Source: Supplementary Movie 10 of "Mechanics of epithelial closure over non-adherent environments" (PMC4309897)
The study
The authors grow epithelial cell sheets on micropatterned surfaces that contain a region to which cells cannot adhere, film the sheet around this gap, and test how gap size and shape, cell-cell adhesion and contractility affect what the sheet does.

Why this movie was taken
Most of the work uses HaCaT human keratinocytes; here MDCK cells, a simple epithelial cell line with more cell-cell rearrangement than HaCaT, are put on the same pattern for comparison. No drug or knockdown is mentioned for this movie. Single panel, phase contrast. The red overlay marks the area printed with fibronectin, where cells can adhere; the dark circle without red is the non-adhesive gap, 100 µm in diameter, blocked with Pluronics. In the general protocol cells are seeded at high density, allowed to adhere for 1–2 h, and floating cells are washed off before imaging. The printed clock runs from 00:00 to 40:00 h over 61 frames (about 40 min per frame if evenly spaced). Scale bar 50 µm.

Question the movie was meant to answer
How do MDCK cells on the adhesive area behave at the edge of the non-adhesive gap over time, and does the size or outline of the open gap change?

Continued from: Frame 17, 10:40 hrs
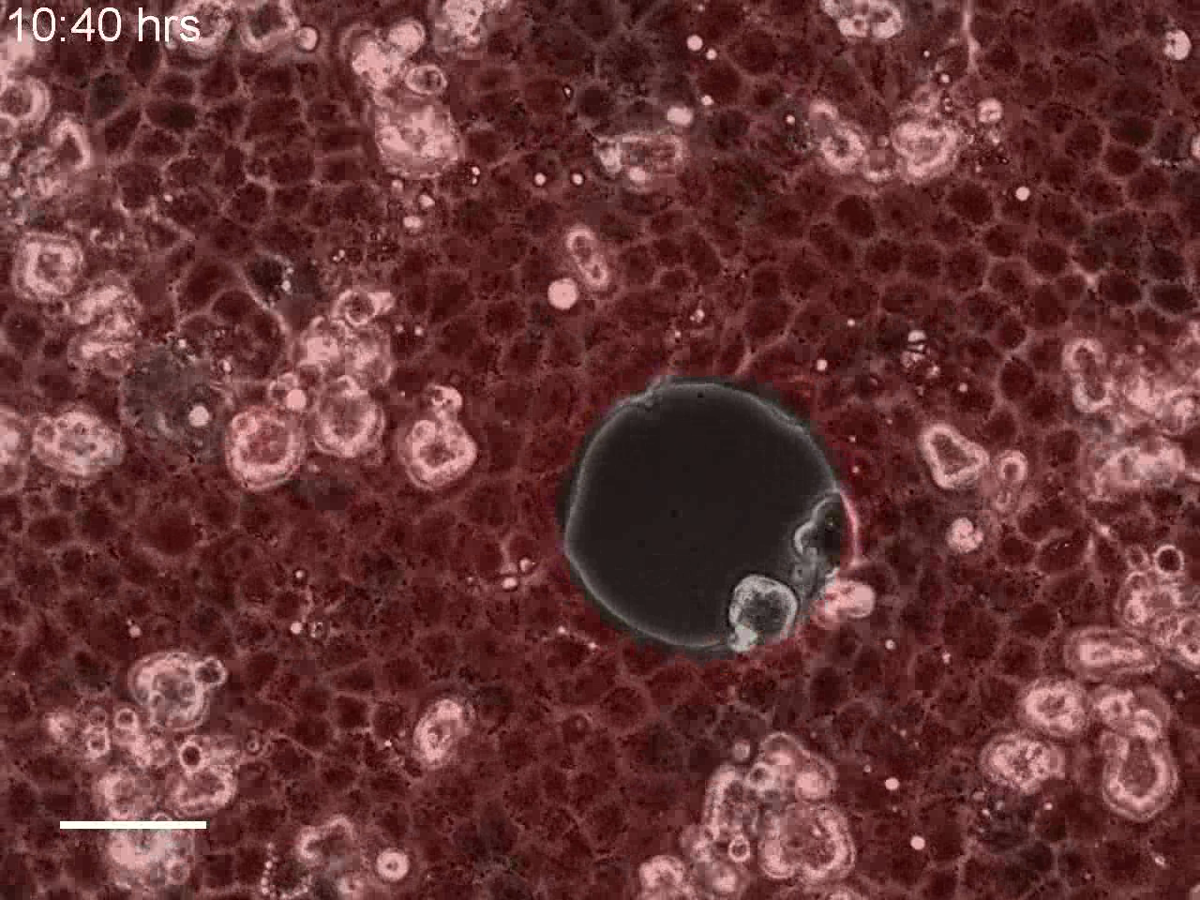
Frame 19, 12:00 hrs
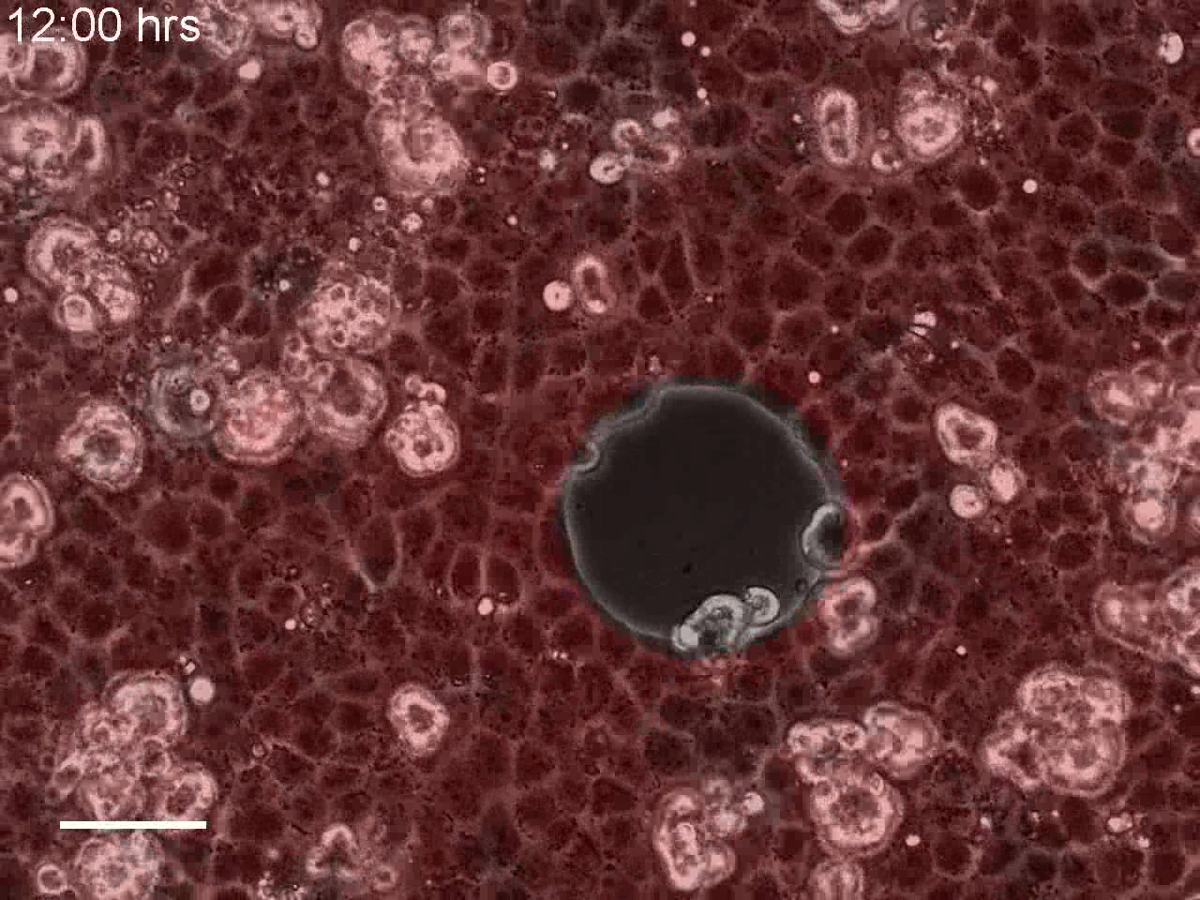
The sheet stays pinned close to the fibronectin boundary, which suggests the withdrawal has settled into a state where the edge probes the Pluronics without gaining ground. The margin is almost a smooth circle at 11:20. By 12:00 a short stretch on the side away from the rim cells has put out a thin lip with a small curled lobe, only a few micrometres deep. This again looks like local protrusion with no integrin grip to secure it.

The larger curled lobe rounds into a smooth body that straddles the boundary at 11:20, then remains as a compact bulge over the gap. That supports a rounded cell or large bleb held at the rim, not an advancing lamella. The resident dome reverses its slide, moving about 15 µm away from the lobe and loosening into a larger mass and a smaller rounded body. Its attachment is evidently weak enough to slip.

On the layer, neighbouring surplus clumps coalesce into a large aggregate, probably through cadherin adhesion.

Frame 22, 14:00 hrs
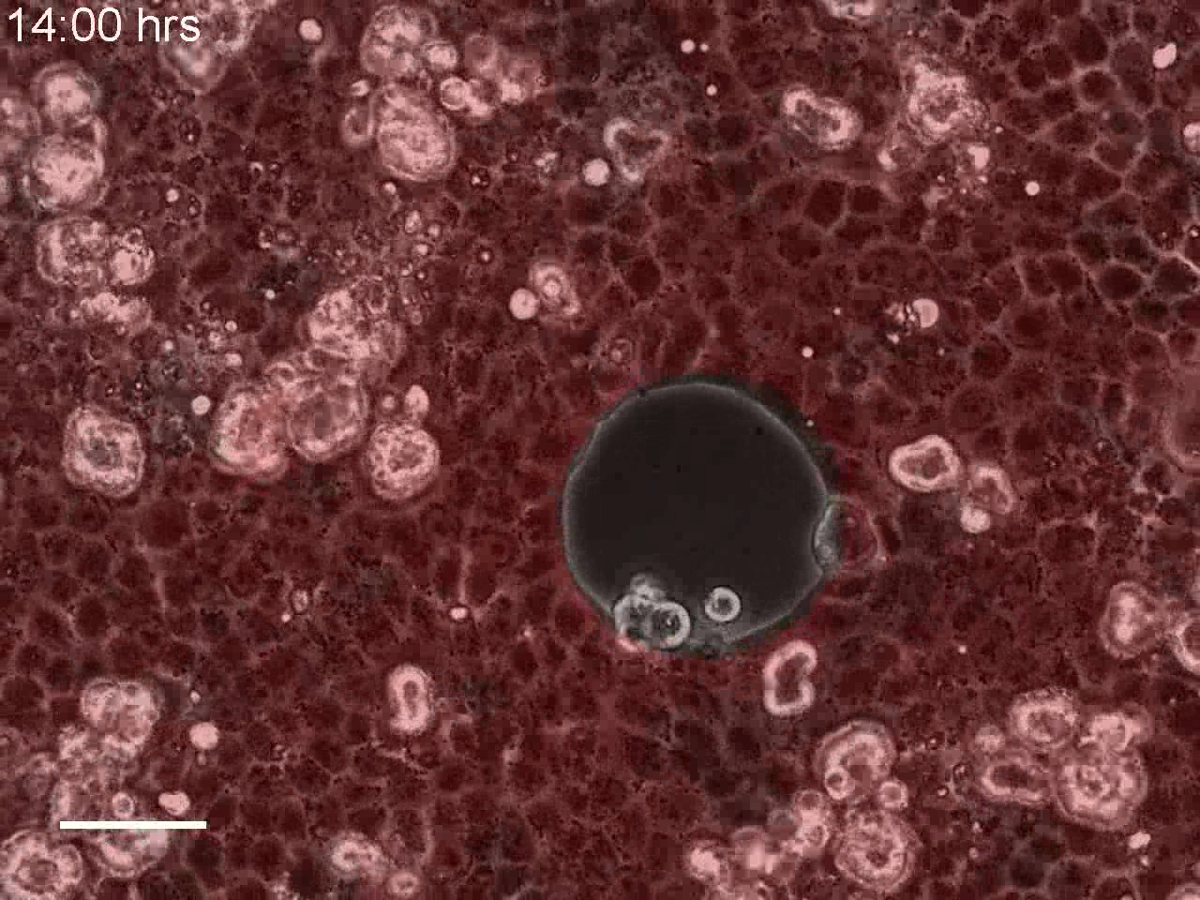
The sheet remains stalled at the fibronectin boundary, and its latest attempt to extend has failed. The thin lip with the small curled lobe has mostly withdrawn by 12:40, and that arc is smooth by 13:20, so the open gap stays close to its full printed circle. This again fits a protrusion without integrin grip being drawn back by tension.

The larger rim lobe flattens by 12:40 into a shallow lens over the gap, joined to a smooth, rounded outline about 20–25 µm wide on the fibronectin side. It could be one large cell straddling the boundary, or a fluid-filled blister; MDCK sheets can form domes by pumping fluid beneath themselves.

The resident cluster slides another 25 µm or so along the rim, shedding a rounded body that stands slightly inward by 14:00. A raised cell on the layer nearby moves the same way, suggesting local sheet flow carries both. Elsewhere, a large surplus aggregate loosens into distinct balls, so clumping is reversible.

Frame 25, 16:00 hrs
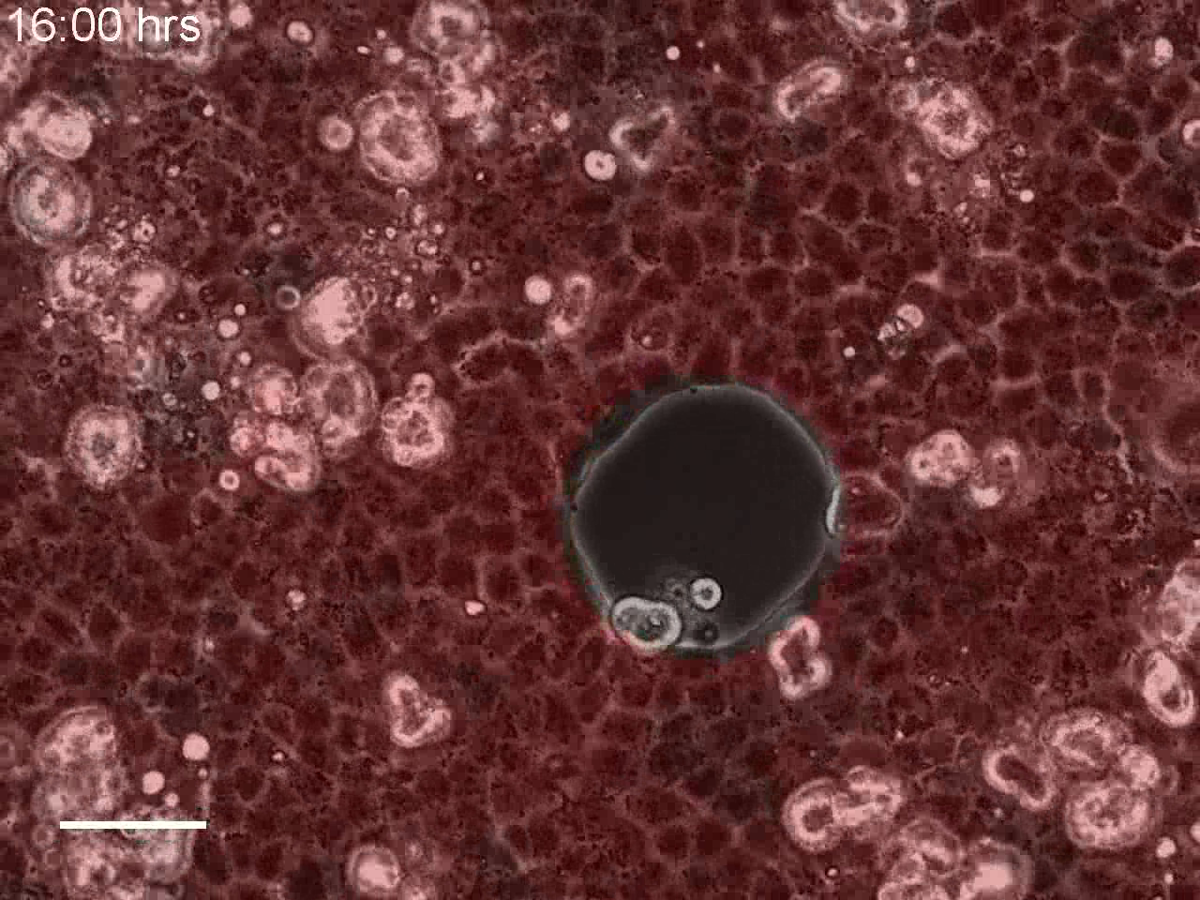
The sheet has resumed advancing over the Pluronics, so the stall near the printed boundary was a pause rather than a settled state. The margin is still close to a circle at 14:40. Shallow chords then form on two opposite sides by 15:20, and they deepen to roughly 5–10 µm by 16:00, making the open gap a blunt polygon again, modestly smaller. This repeats the earlier pattern: crowding or protrusion probably carries unsupported edge cells outward, and tension between anchored corners straightens them. Whether the gain will last is unclear.

The rim lens bulges a little farther at 14:40, then shrinks to a thin crescent while its rounded outline on the fibronectin extends several micrometres away from the gap. One body straddling the boundary is therefore probably shifting back onto adhesive ground; a large cell or a fluid-filled blister remains possible.

The resident cluster compacts into a smooth two-lobed body, still held at the rim. The raised cell or small group nearby reaches the boundary without spreading.

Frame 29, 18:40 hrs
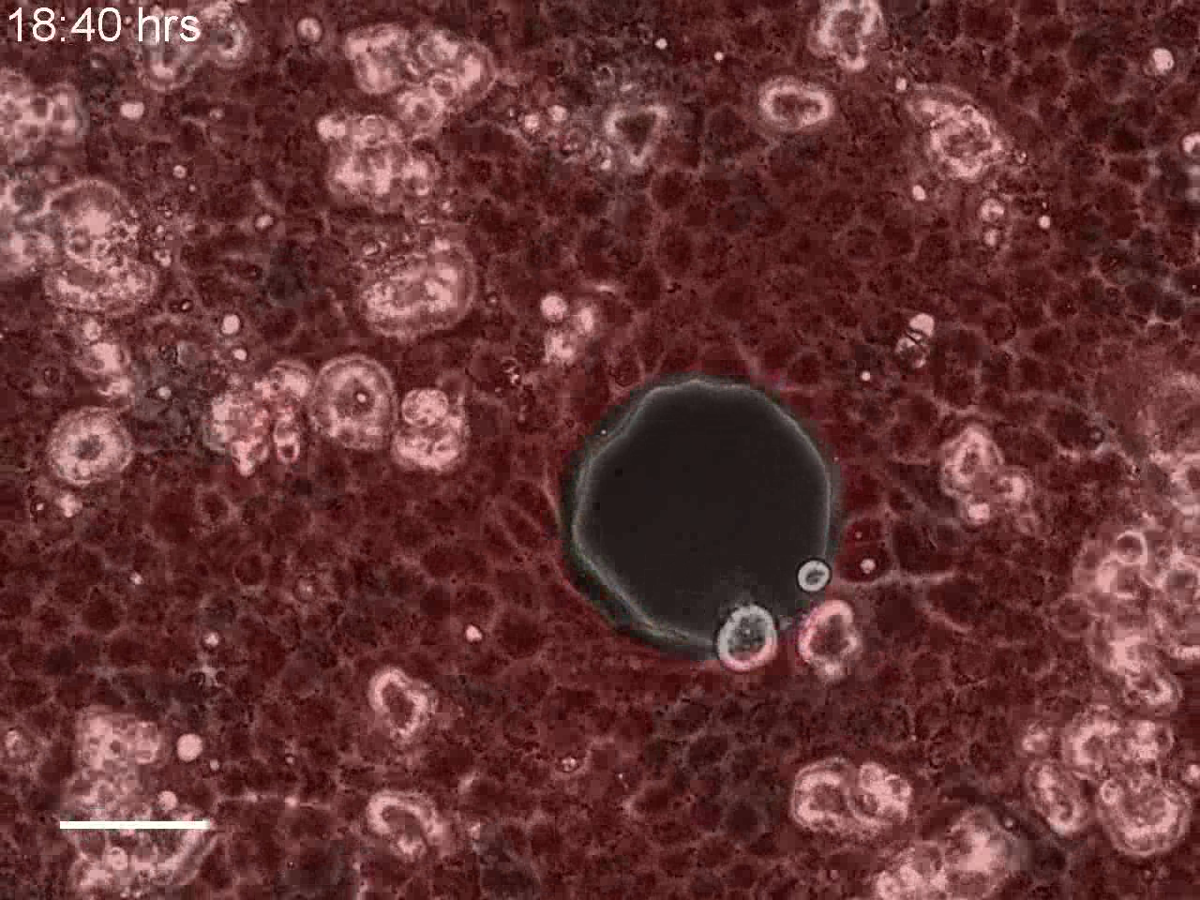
The sheet keeps its modest advance over the Pluronics but redistributes it rather than closing the gap. The lower chord beside the raised rim cell relaxes toward the printed boundary, while a new chord forms on the arc the resident cluster has left and stands about 8–10 µm out by 18:40. The opening stays a blunt polygon of similar area, so local gains still seem hard to secure without integrin grip. Faint spoke-like cell borders now run outward from parts of the rim, consistent with the margin and surrounding tissue pulling on each other.

The rim lens thins to a sliver at 16:40 and is gone by 17:20, and its rounded outline on the fibronectin gives way to elongated cell borders. A straddling cell probably spread into the layer, though a collapsed blister would look similar.

The resident cluster rounds up and slides about 35 µm along the rim; its shed body travels the same way and reaches the margin. Neither spreads, so their hold remains weak. On the layer, surplus clumps keep merging and loosening.

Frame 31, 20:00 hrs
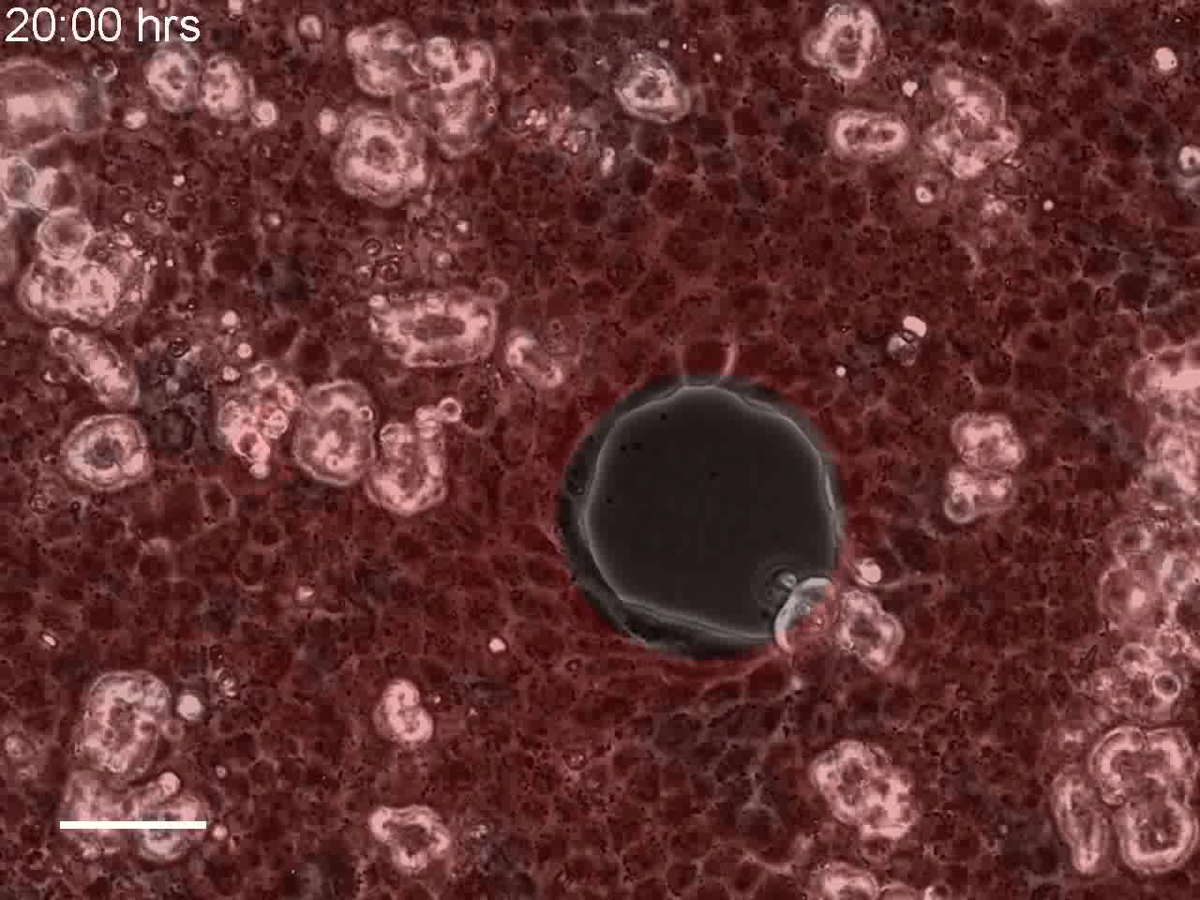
The sheet is extending its hold over the Pluronics, and the new ground lies mainly on the side away from the rim cluster. Overhang there grows modestly, from roughly 5–6 to 8–9 µm, and links with a straight lower chord that deepens to about 11 µm, mostly by 19:20. The opposite margin stays near the printed boundary, so the opening becomes somewhat smaller and off-centre. Unlike earlier trades of ground, this gain has no obvious matching loss yet. At the top of the rim, two bright borders frame a cell pointing toward the gap, consistent with tissue pulling back against the margin, though borders alone do not measure force.

The resident cluster slides another 20 µm or so around the rim and flattens from a ball into a lens straddling the boundary, perhaps beginning to grip fibronectin. The neighbouring raised cell shifts the same way, away from the gap, supporting local sheet flow. A blurred body now lies inward of the cluster; it may be the shed body or a new bleb.

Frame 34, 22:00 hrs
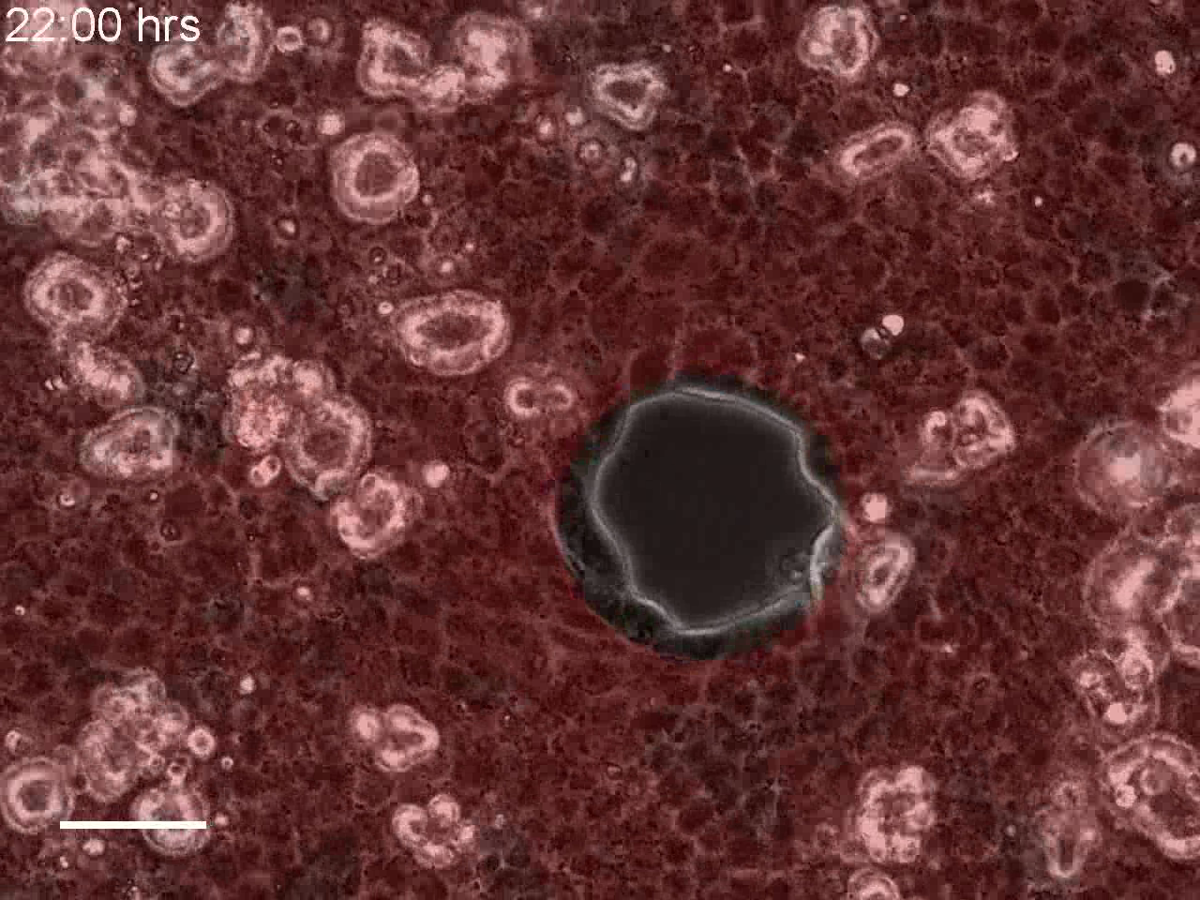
The sheet keeps its foothold over the Pluronics and extends it, with no large loss elsewhere. Overhang on the side away from the rim cluster deepens from roughly 8–9 µm to 12 µm, and to about 17 µm along its lower part. By 22:00 the upper margin nearer the cluster has also moved several micrometres inward, leaving a scalloped opening of only about 70% of the printed area along the cell-free arc.

The new shape matters: two stretches now bow into the gap between sharper recesses. Edge tension alone would give straight or outward-curving arcs, so protrusion or crowding behind the edge is probably pushing locally, while recesses near the boundary may remain anchored. Elongated cells with radial borders fan out behind the lower margin at 20:40, then become less distinct, perhaps as strain eases or neighbours rearrange.

The rim cluster slides nearly 20 µm and thins to a crescent, while two raised bodies beside it move similarly, strengthening the case for local sheet flow. Surplus clumps continue rounding into smooth, ring-like aggregates; whether these enclose lumens is unresolved.

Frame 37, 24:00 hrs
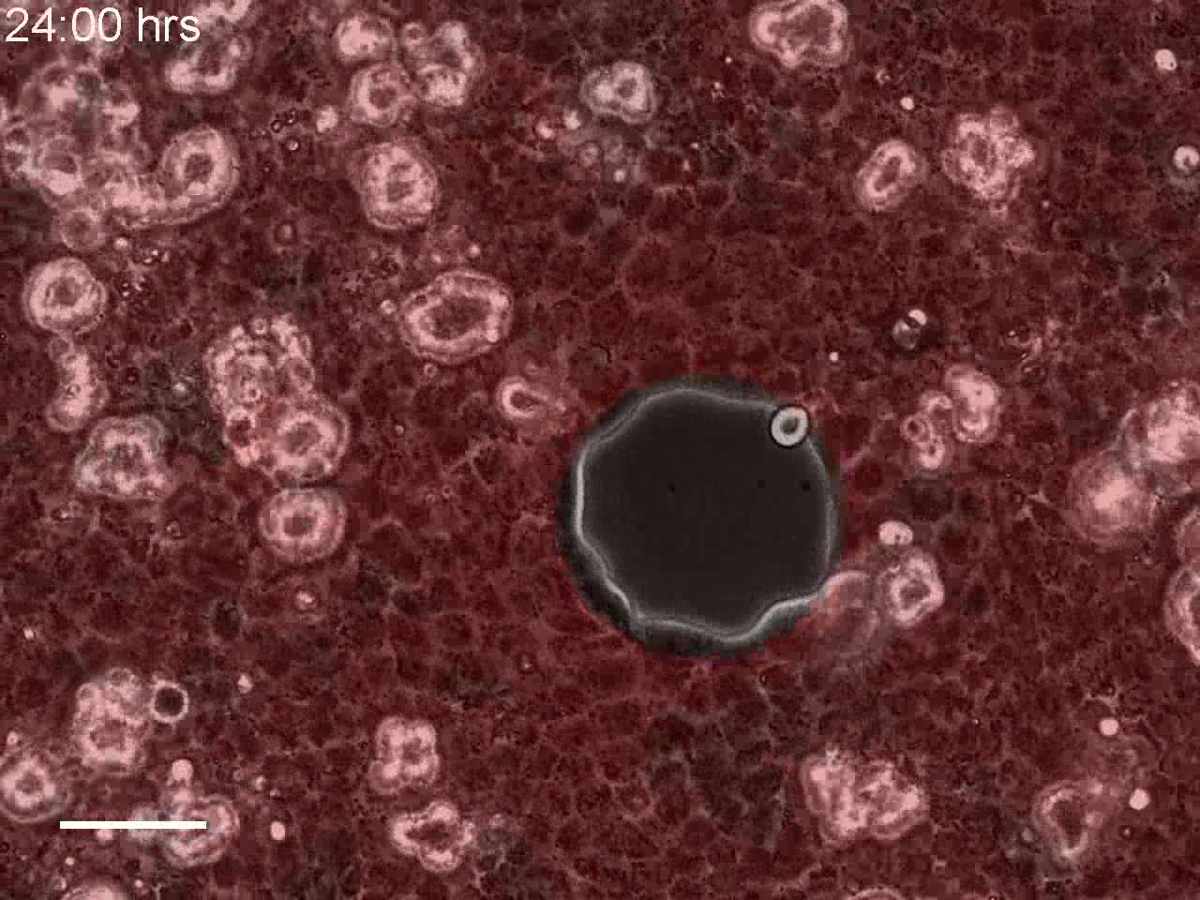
The sheet makes its furthest advance so far and then loses it. At 22:40 the margin on the rim-cluster side also swings out, to about 10–12 µm over the Pluronics as the cluster leaves, and the opening is down to roughly two-thirds of the printed area. Then the edge draws back almost all round: the deepest overhang shrinks from about 17 to 9 µm by 24:00, the upper margin opposite also withdraws, and the opening returns to about four-fifths of the printed circle, larger and rounder. Retreat on several sides within about an hour suggests that tension behind the edge again beat a margin without integrin grip; only the lower margin keeps clear scallops.

Small rounded bodies appear at the upper rim at 22:40, an irregular clump lies inside the gap at 23:20, and by 24:00 one round body remains at the margin. They may be extruded or dying cells, but floating surplus cells could also have drifted in.

The rim crescent moves back onto the fibronectin, where a smooth outline some 25 µm wide recalls the earlier straddling body. A large cell or fluid-filled blister remains possible.

